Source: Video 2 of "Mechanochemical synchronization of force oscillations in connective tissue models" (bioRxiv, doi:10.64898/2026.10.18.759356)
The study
The authors embed multicellular fibroblast spheroids in 3D collagen gels, film them, and use the displacement of beads in the gel to measure the forces the cells exert on their surroundings. They compare cell types, gels and drug treatments.

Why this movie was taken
It is part of the basic description, showing a cell source other than the breast cancer-associated fibroblasts mainly used. One untreated spheroid, made from 4000 primary human fibroblasts from healthy breast tissue, sits in 1.2 mg/ml collagen I. Single brightfield panel at the spheroid's equatorial plane; no fluorescent marker. Beads of 4 µm in the gel serve as tracers of matrix movement. Images every 2 min for 24 h according to the caption; the file has 721 frames but only about 361 distinct ones, so the effective step may be about 4 min. Printed clock 0:00:00 to 1 day, 0:00:00. Scale bar 200 µm. The file is labelled Video 2; the frames alone could not tell it from Video 1 (cancer-associated fibroblasts).

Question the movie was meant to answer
How do the spheroid and the surrounding bead-filled matrix change or move over 24 h, and with what time course?

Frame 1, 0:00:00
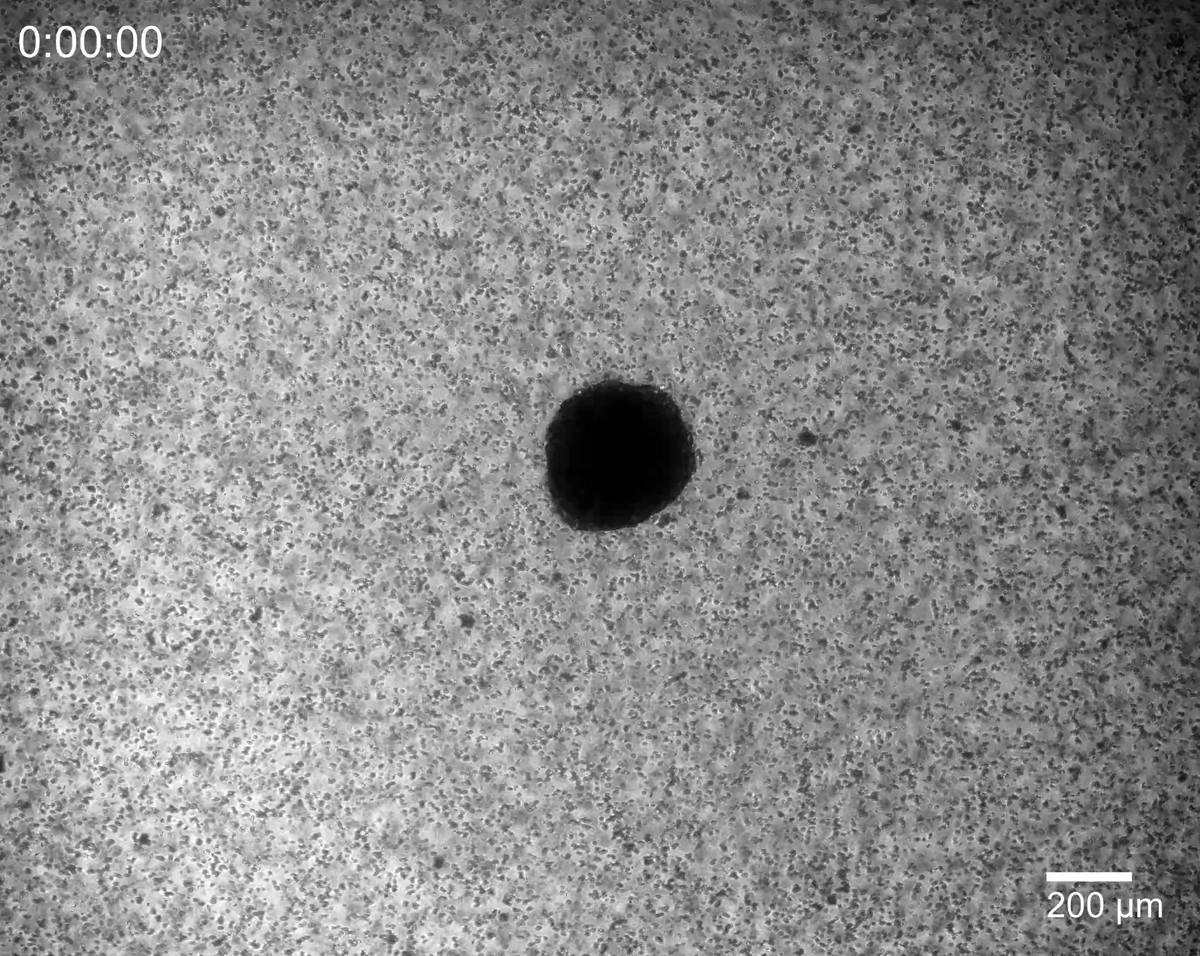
About 4000 primary fibroblasts from healthy breast have been packed into a single tissue-like ball, probably held together by cell-cell adhesions and matrix they secreted themselves, and set in a soft, fibrous collagen I gel. In other work, fibroblasts in such gels grip collagen through integrins, extend actin-rich protrusions along the fibres, and pull with myosin II. Because collagen fibres link up, stiffen under tension and buckle under compression, this pull can travel many cell lengths. The beads, trapped in the network, report how far the matrix moves. The experiment asks how the collective loads its surroundings over a day, and whether cells also leave the ball.

At time zero the fibroblasts form a compact, nearly round spheroid roughly 340 µm across, too thick to transmit light, so its interior cannot be read. Its margin is slightly uneven at the scale of single cells, but no strands or escaped cells reach into the gel. Beads lie fairly evenly right up to the surface, with no radial alignment or crowding, so the cells have not visibly remodelled the collagen. The gel is probably close to unstressed, although one frame cannot exclude small forces built up before filming; this bead pattern is the reference for later displacement.

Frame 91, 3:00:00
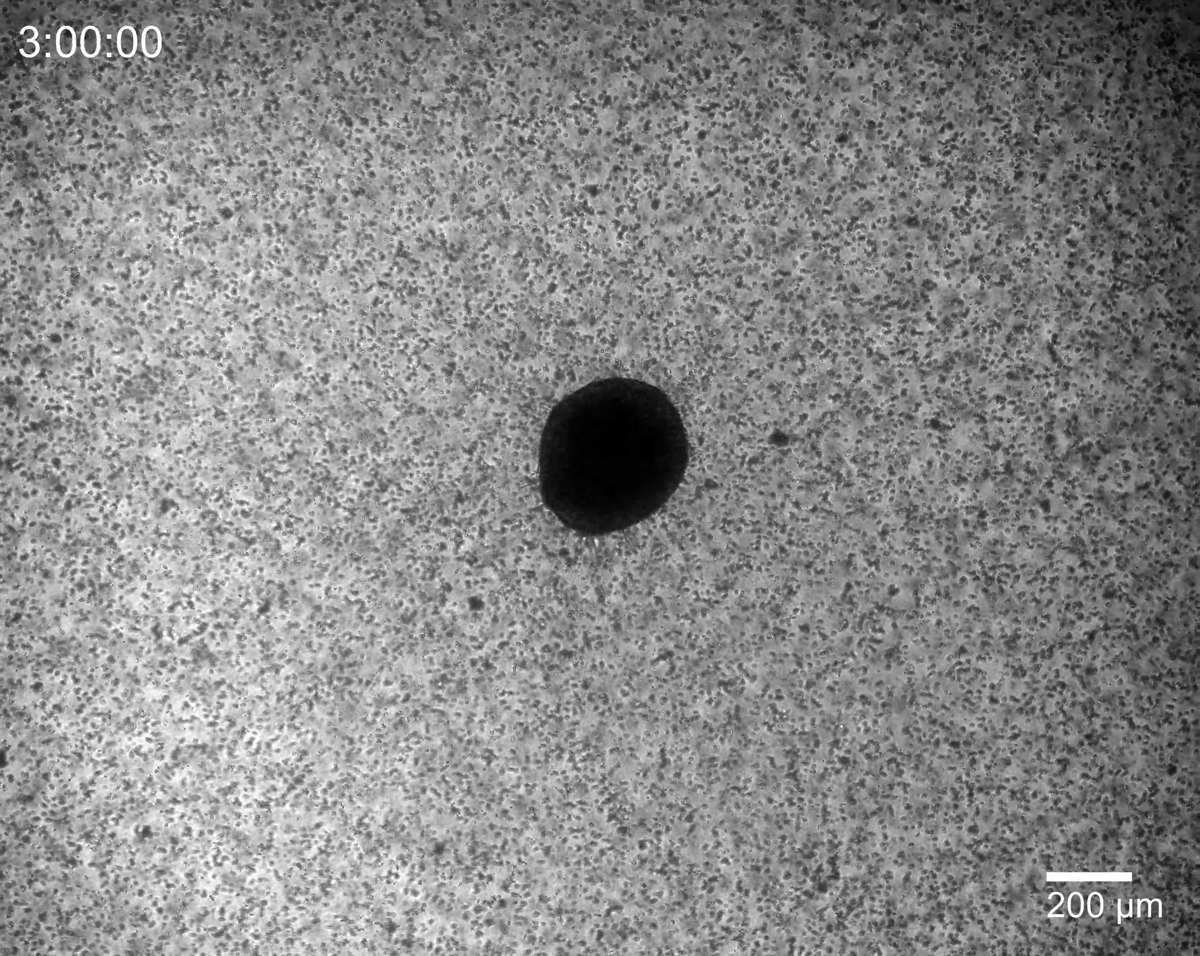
The fibroblasts are already pulling the collagen inward, and they began within the first half hour, so attachment and myosin-driven contraction need no long visible lag. Large particles trapped in the gel some 250 to 350 µm from the surface have come roughly 50 µm closer to the spheroid, while particles 650 to 850 µm away on several sides have come about 30 µm closer. The inward flow continues through all three hours, with no sudden jump.

The spheroid itself has not shrunk; it is slightly taller and its margin smoother. Beads have therefore moved because surface cells draw matrix toward them, probably by repeated gripping and pulling on fibres, rather than because a shrinking ball drags the gel along. Beads now crowd the surface, and fine radial streaks border it, perhaps aligned collagen or early protrusions, which brightfield cannot separate. No cell has visibly left, so force transmission precedes any invasion. The spheroid shifted sideways by under 20 µm, through uneven pull or drift.

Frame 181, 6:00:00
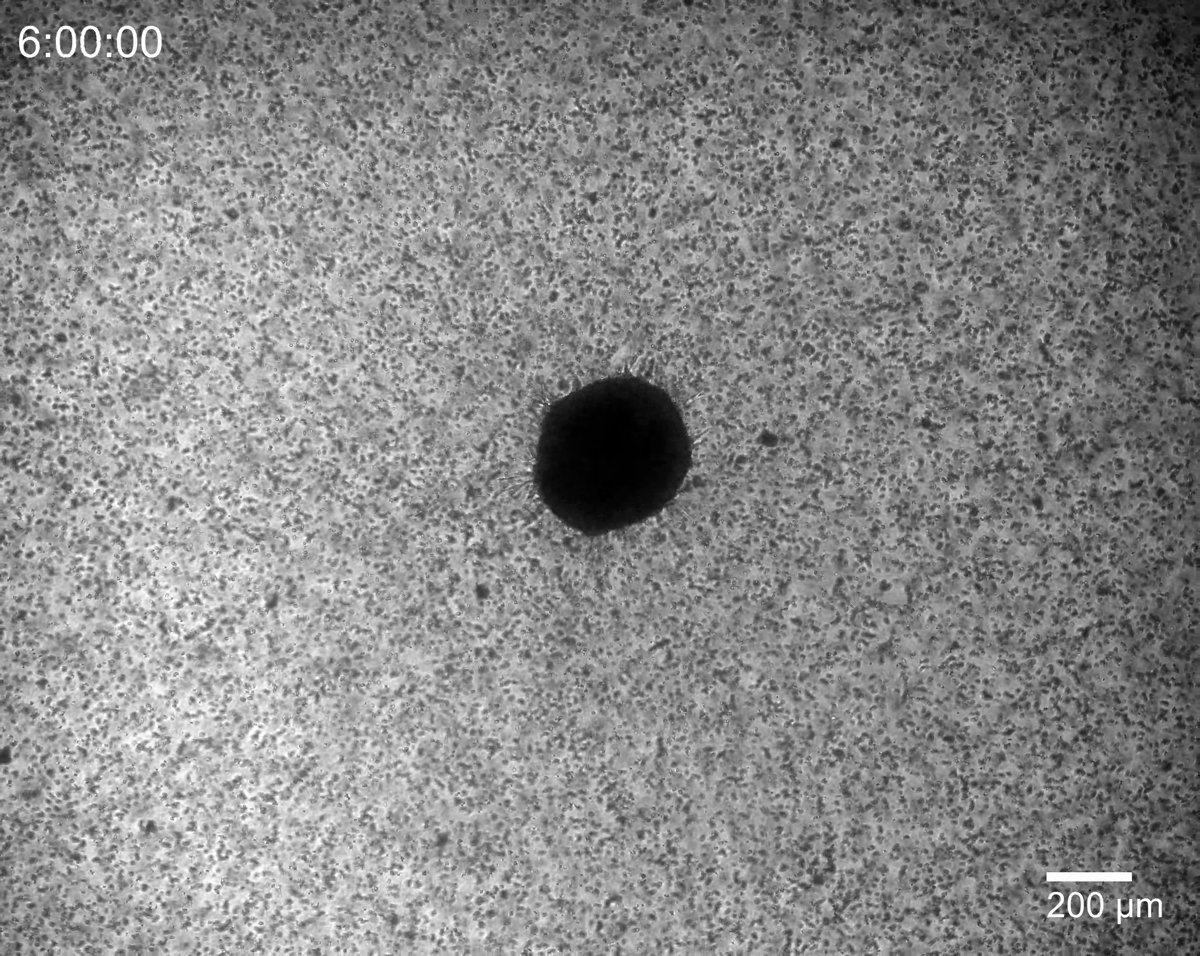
The surface fibroblasts have begun extending into the gel while the collective keeps pulling it in. Strands bordering the spheroid grow from faint streaks into distinct radial spikes, clear from about 4 hours, especially on the left, and several tens of micrometres long by 6 hours. Their growth and tapered, refractile outlines make cell protrusions more likely than collagen bundles alone; the cells probably push actin-rich extensions along fibres their own traction has aligned. No cell has visibly detached.

The inward flow remains steady but slower than before, without any reversal: particles 200 to 300 µm from the surface move another 20 to 30 µm, and distant ones about 15 µm, roughly half their earlier displacement. Contractility need not have fallen, because collagen strained this far probably stiffens and yields less to each added pull. The spheroid widens by about 15 µm and becomes slightly angular, probably as its rim cells advance outward, so its shrinkage still cannot explain the matrix movement.

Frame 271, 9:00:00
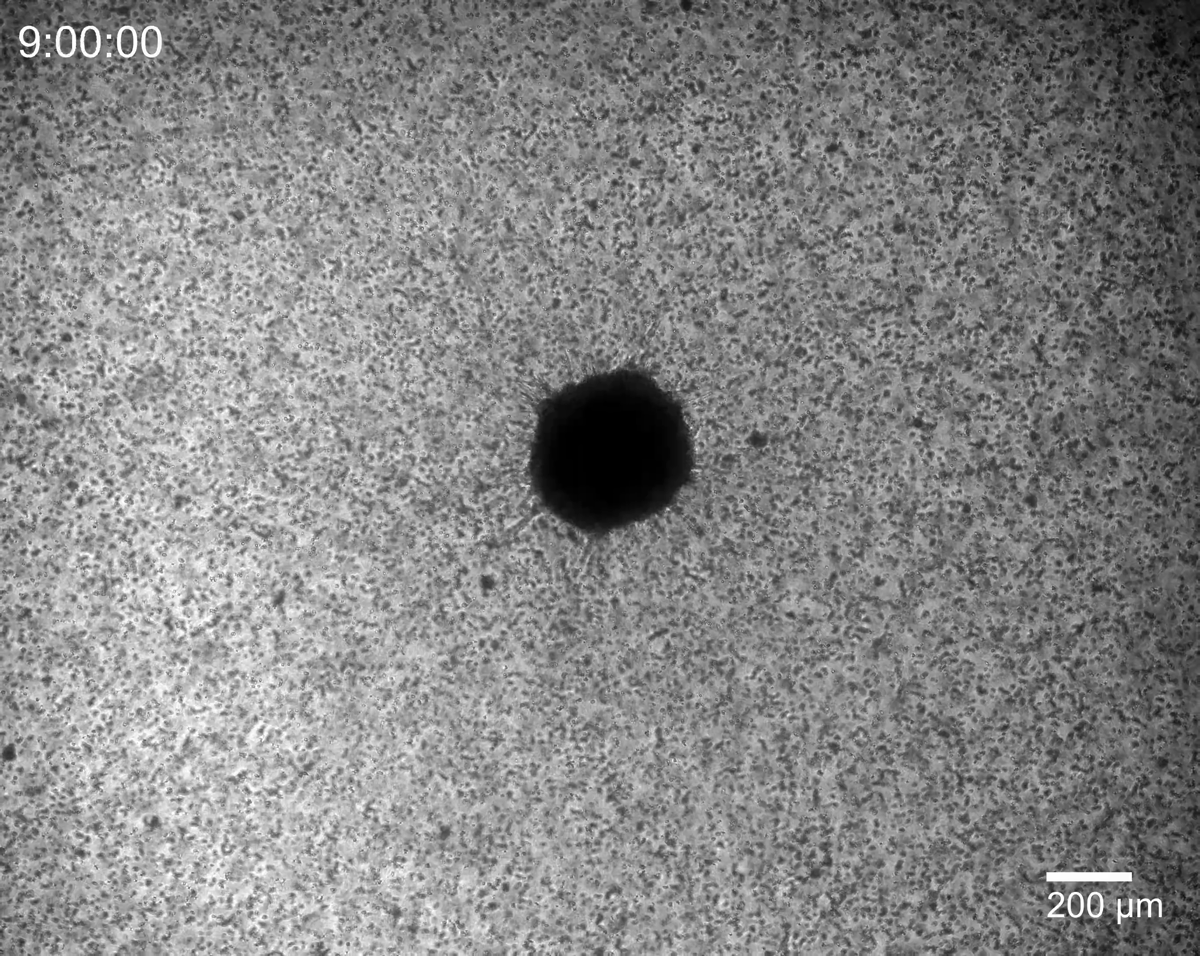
The fibroblast collective now interrupts its pull twice with a brief, coordinated release. Around 6:40 the matrix stops moving in and gives back a few tenths of a micrometre, most clearly on the left, then is drawn in at more than twice the usual pace by 6:48; around 7:28 it gives back about 0.5 µm, most on the right and above, and is again recovered within about ten minutes. Many surface cells probably drop myosin tension nearly together and then re-tighten. The movements are small, but opposite sides move in opposite, outward directions, which drift of the whole gel would not produce.

Between these pulses the pull is sustained, only slightly slower than before: particles roughly 180 to 260 µm from the surface move in by about 20 to 25 µm, and distant ones by 10 to 20 µm. Meanwhile, from about 7.5 hours, a strand lengthens on the lower-left side to roughly 100 µm or more, and spikes appear along the underside. The long strand could be one elongated cell or several in file, perhaps with aligned collagen, since brightfield does not resolve nuclei or boundaries. No cell has clearly separated, so this looks like early invasion anchored to the collective. The spheroid broadens by about 15 µm and its rim roughens, consistent with surface cells pushing outward.

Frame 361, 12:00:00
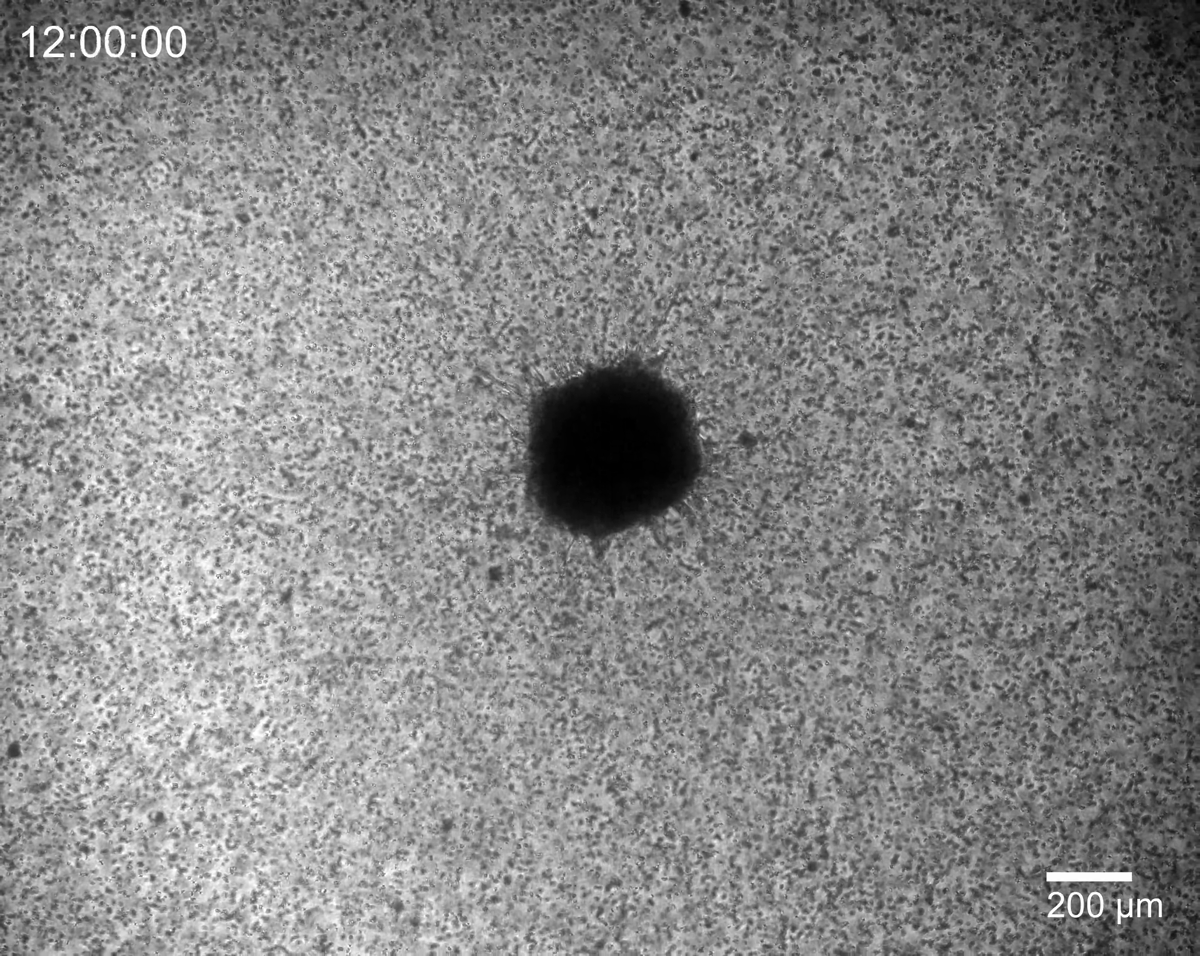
The fibroblasts briefly let go of the gel and then take it back. Between 9:24 and 9:32 the matrix on every side springs outward by about 3.5 µm, and by 9:44 the cells have drawn it in past where it was. The recoil is almost as large 1 mm away as beside the spheroid and points outward in all directions, so neither drift nor a change of magnification explains it; the dense body widens by several micrometres at the same moment. A coordinated dip in myosin tension across the collective is the likely cause, although an outside disturbance of the dish cannot be excluded. The recoil shows that part of the displacement is held by live tension. The long lower-left strand stays in place throughout, so its loss did not cause it.

Otherwise the pull continues without further slowing: particles near the spheroid move in 20 to 25 µm and distant ones about 10 to 20 µm.

Strands prove changeable. The lower-left one persists past 10 hours, then shortens and blurs to a faint patch by 12 hours, through retraction, loss of focus or separation. Strands lengthen above the spheroid, one on the upper right reaching over 100 µm, and a pointed extension forms on the underside from about 10.5 hours. The dense body widens by another 20 µm or so, probably as rim cells push outward and matrix gathers there.

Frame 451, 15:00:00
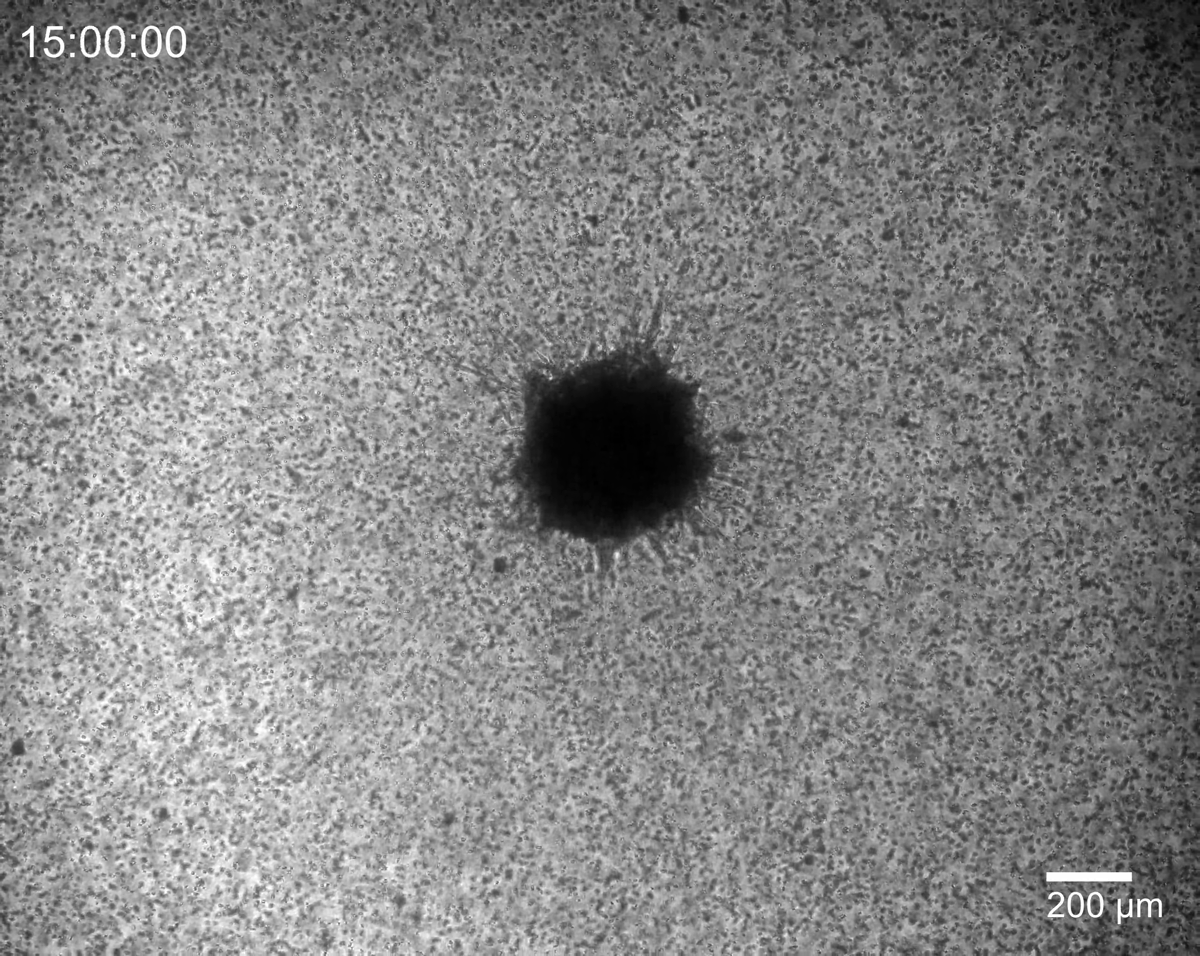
The fibroblasts are shifting from isolated probes to a fringe of sturdier extensions around most of the spheroid, while still hauling collagen inward. The upper-right strand becomes thicker and darker rather than steadily longer, staying just over 100 µm beyond the rim; probably cell bodies are following the thin leading processes, or neighbours are joining the same collagen track. From about 13.5 hours, several blunt, refractile extensions multiply along the underside, and finer ones fan out on the lower right. None has clearly detached.

Traction is kept up as the cells spread, and no further recoil interrupts it: nearby particles move in about 15 to 20 µm and most distant ones 12 to 16 µm, slightly less than in the previous interval. The dense body widens by roughly 30 to 40 µm and its edge turns ragged, with pointed corners where strands are rooted. A particle on the right has roughly halved its gap to the rim, since the matrix moves in as the rim moves out. Fibroblasts probably use the anchored, tensed fibres both to pull on and to crawl along.

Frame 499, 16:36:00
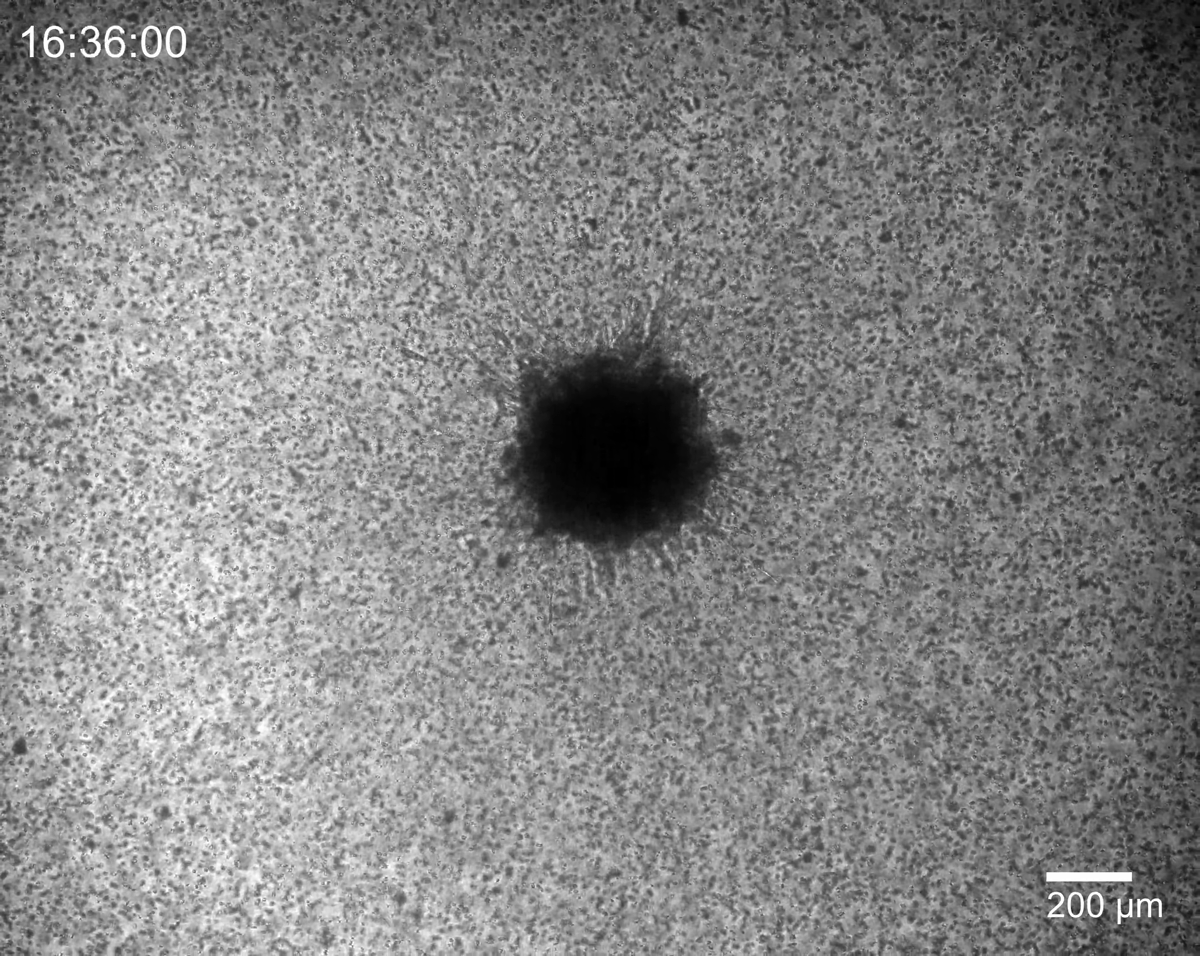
The fibroblasts are sending thinner, longer-range extensions into the gel while their pull on the matrix weakens. On the upper left, a fine strand lengthens, and by about 15:48 a dark, spindle-like segment is distinct some 200 µm or more beyond the rim; it then holds its place. This is probably an elongated cell, perhaps linked to the ball by a process too thin to resolve, so it may be a first leader cell, but this plane cannot establish separation. A hair-thin line also appears below the spheroid, either a slender cell process or a tensed collagen bundle.

The collective releases and re-tightens once more: around 15:36 the matrix moves outward by about 0.3 µm, mostly on the right and below, and by 15:44 it is pulled in by more than 1 µm. Overall, near and distant particles alike move in only about 5 to 7 µm in 1.6 hours, about a third slower than before. The upper-right strands persist without reaching farther. The dense body widens by a further 20 to 30 µm, with new dark bulges on its left side, probably surface cells moving outward along with gathered matrix.

